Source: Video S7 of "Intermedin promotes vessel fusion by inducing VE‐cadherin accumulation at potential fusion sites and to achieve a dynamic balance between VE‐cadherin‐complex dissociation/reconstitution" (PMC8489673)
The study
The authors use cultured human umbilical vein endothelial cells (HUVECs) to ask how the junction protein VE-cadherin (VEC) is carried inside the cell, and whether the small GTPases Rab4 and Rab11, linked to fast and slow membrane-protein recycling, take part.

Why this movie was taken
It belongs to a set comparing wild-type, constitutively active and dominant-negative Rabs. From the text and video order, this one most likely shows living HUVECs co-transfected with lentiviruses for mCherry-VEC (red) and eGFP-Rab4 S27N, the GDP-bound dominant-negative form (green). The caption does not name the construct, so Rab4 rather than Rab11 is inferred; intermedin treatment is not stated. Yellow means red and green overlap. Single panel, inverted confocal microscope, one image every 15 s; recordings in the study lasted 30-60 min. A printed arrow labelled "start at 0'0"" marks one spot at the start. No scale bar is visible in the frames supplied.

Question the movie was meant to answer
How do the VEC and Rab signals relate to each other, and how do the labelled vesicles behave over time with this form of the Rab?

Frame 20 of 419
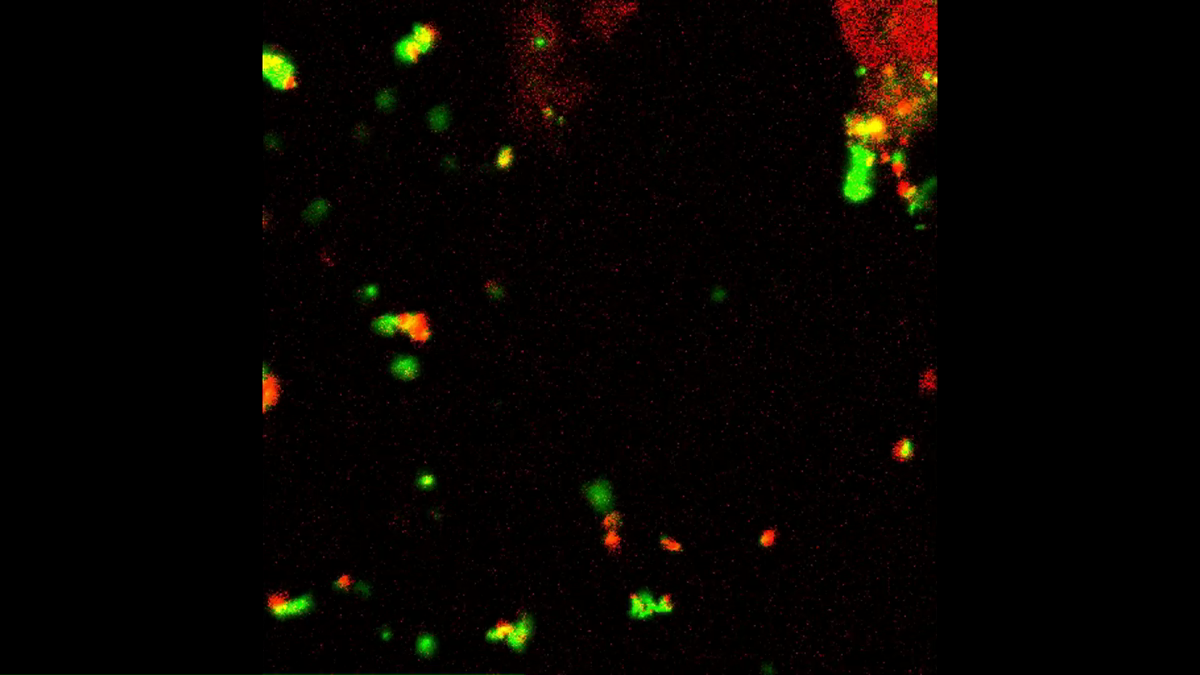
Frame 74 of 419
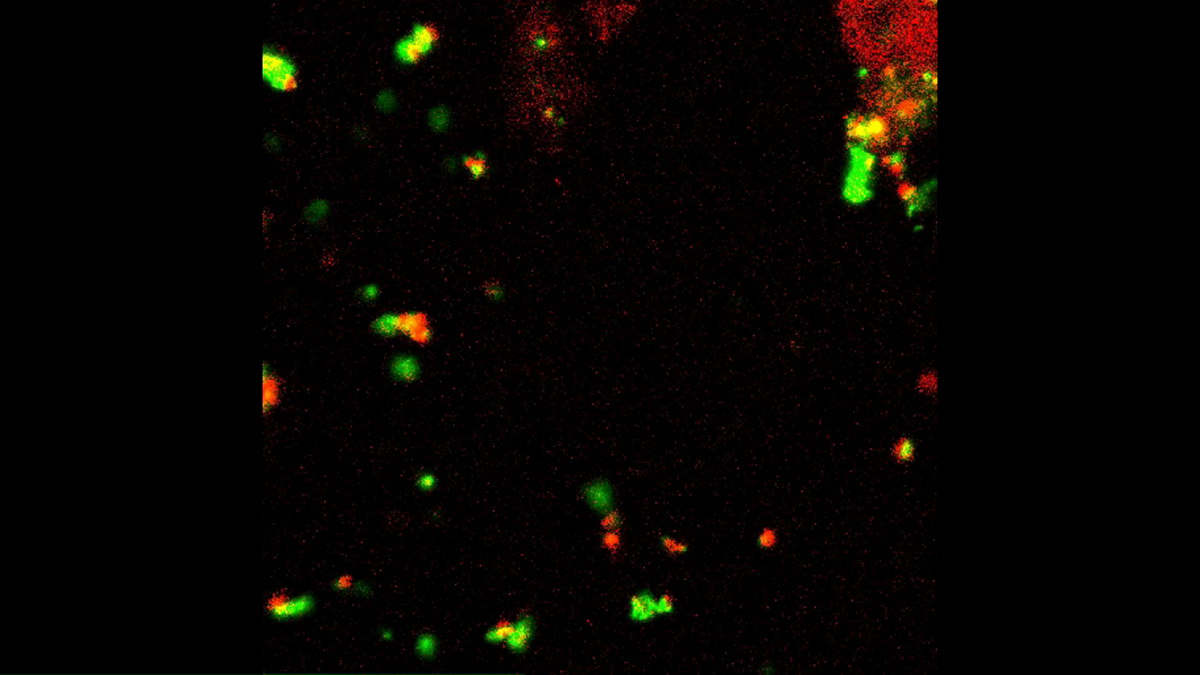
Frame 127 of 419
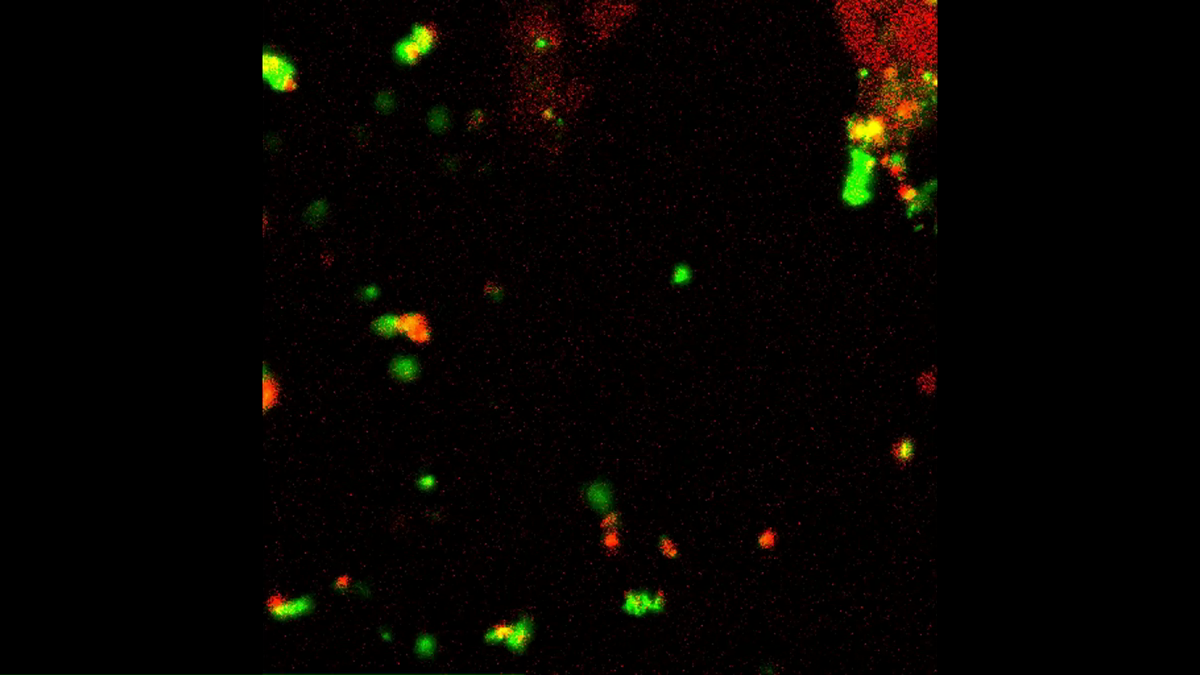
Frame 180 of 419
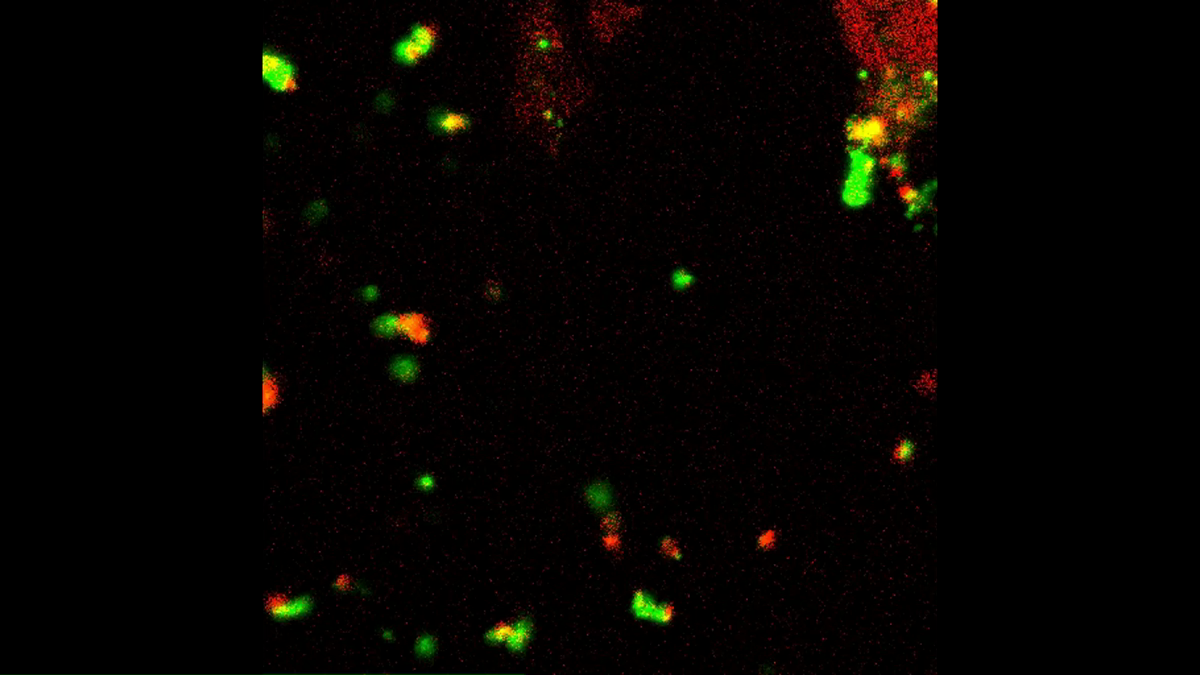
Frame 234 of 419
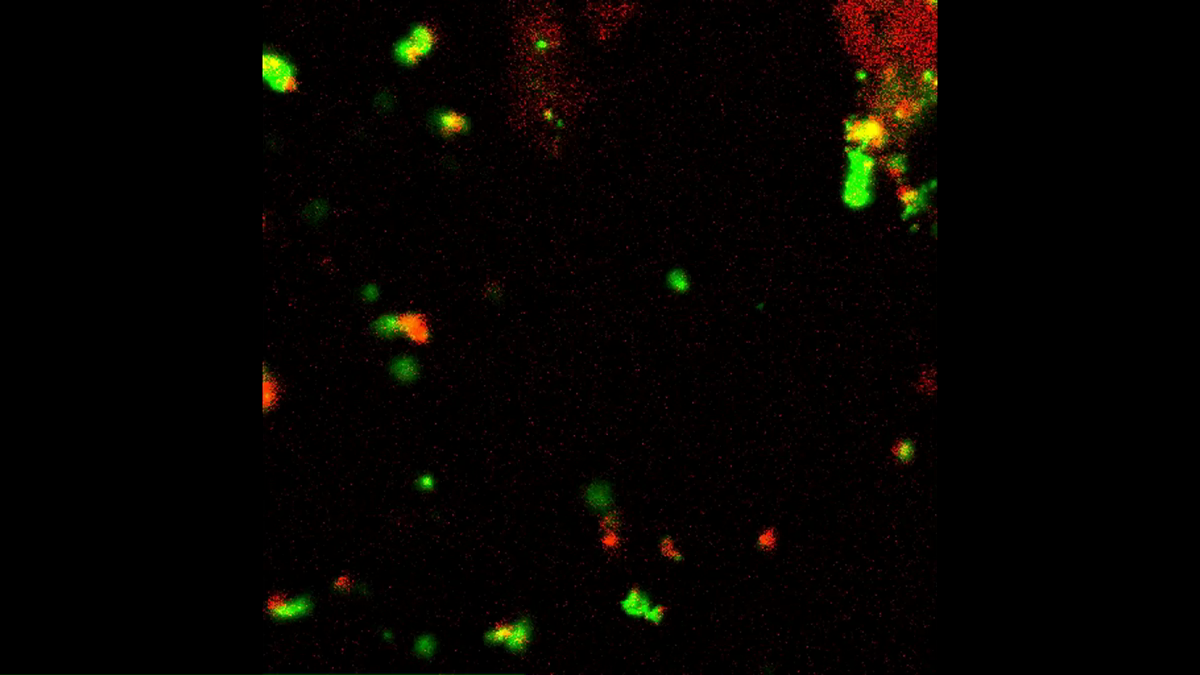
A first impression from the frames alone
A wandering VEC–Rab body is captured on contact with a stationary Rab body and stays there. The frames show the marked body changing place and focus with both signals together through frame 142. By frame 154 it lies against a Rab body that had been stationary since frame 1, and it remains there to frame 414, first pivoting and then compact. Several earlier close passes by a fainter Rab body did not hold it. In other cells, tethering before fusion is a known endosome step. A docked pair held for many images without VEC filling the partner could be an arrested pre-fusion state under GDP-locked Rab (inference). Non-specific sticking to a surface, or one body lying over the other, is equally possible.

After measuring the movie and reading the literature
Wandering VE-cadherin particle stops beside a Rab particle
A drifting particle carrying VE-cadherin and mutant Rab4 stops abruptly against a motionless green particle, but 2 of the 3 such stops found in six movies, one of them with normal Rab4, happened with no visible partner nearby, so neither a partner nor the mutant is needed.

No z-stack, membrane channel or replicate count exists for this movie, so the cause of the stop is untested. What follows separates the event from its explanation.

Video S7 shows HUVECs with mCherry-VE-cadherin and eGFP-Rab4 S27N; the same field is the Rab4Neg row of Fig 7H. Its 419 file frames hold 61 real images. The first reader saw correctly. The marked body wanders for 20 images with a median step of 9 px (about 0.7 µm), in and out of focus. It touches the edge of a green body that had not moved, and stays for the remaining 41 images with a median step of 0.84 px. It pivots, then looks compact. Five static bodies do not jump at that moment, and VE-cadherin does not clearly fill the partner. This is 1 event.

If arrested docking under inactive Rab4 were the general cause, stops should need a partner and the mutant. An automatic search of six movies found 3 lasting stops. Only 1 of 3 was beside another body. A second, in S7 itself, happened 178 px from any older body, at a site dark beforehand. The third was in S3, the wild-type Rab4 with intermedin field of Fig 7C, 70 px from any older body. So neither a visible partner nor the mutant is needed for a particle to stop. Nearness is not enough either: in S5, active Rab4, a green body stays 18-28 px from a red one for 8 images and leaves.

The partner looks softer than the visitor, and its left edge stays at the same place. One body lying over the other is plausible, though softness may be its own texture. Some measurements go the other way. Only 4% of the area near the earlier path lies so close to the partner, the partner's edge jitter rose from 0.32 to 0.47 px, and its steps correlate with the visitor's x position, although visitor light contaminates that fit. Plain adhesion between the two bodies therefore remains possible, about 20%.

The passages and figures read report reduced movement for the Neg mutants, not capture. The nearest opened paper describes second-scale kiss-and-run docking with many events and controls; tethering without fusion and adhesion of shed vesicles are also known.

Conclusion: a real stop, most likely sticking to something unlabelled (about 70%). A link to Rab4 state is not shown. The search misses stops on bright or crowded places, and one field per construct allows no comparison of rates.

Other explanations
1. Adhesion between the two bodies, unrelated to Rab state (about 20%). For: contact and arrest coincide, first touch at the edge then pivoting, 4% chance location. Against: 2 of 3 arrests lack a partner; a green body in S5 stays 18-28 px from a red body for 8 images (16-23) and leaves. An anchored partner would not need to move, so the unmoved edge does not exclude it. 
2. Endosome docking arrested before fusion by GDP-locked Rab4 (about 5%). For: 41 images of contact with no clear VEC transfer. Against: solo arrest in the same movie and with wild-type Rab4; 1 event; no fusion seen in any control to compare. 
3. Capture on cytoskeleton or inside a thin lamella: included in the best explanation, not separable. 
4. Stage drift, splice, focus jump or bleaching (under 3%): static bodies do not jump. Bleaching is present (a static green body falls from 34 to 8 units) and explains later fading, not the stop.

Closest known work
Nearest opened: PMC9359993, Rab11 and Rab5 vesicles docking on sorting endosomes by kiss-and-run, with residence in about 4 s steps in HeLa. Same: a vesicle stops on an endosome. Differs: seconds not minutes, many vesicles counted, controls and cargo flow. PMC8186482 (opened): SNARE loss accumulates tethered carriers by electron microscopy; differs in showing tethers and not involving Rab4. PMC4092869 (opened): GDP-bound Rab4a S22N in HUVECs alters VEGFR2 traffic; no docking arrest in the passages read. PMC11473597 (opened): shed micron-scale migrasomes can adhere to matrix or cells; similar behaviour, no marker here. PMC5824891 and PMC7463713: abstracts only. What is left as new: one unreported contact-and-stop event, with no demonstrated Rab4 dependence.

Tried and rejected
Splice, drift and focus jump: rejected. First automatic tracks of static controls jumped between peaks and were replaced by tight-window tracks. VEC filling: no clear change. Edge-following: rho -0.50 with visitor x, contaminated by visitor light, so not used either way. The earlier-noted 9-image stay in S5 was re-measured as 8 images at 18-28 px. S8 arrow object enters from below the field, so its earlier motion is unseen and it is not counted. S4: late passes by a mobile body near a static one without lasting hold. No rate comparison between constructs is made: the search found 2 stops in Rab4 S27N, 1 in wild-type Rab4, 0 in four other movies, with one field each.

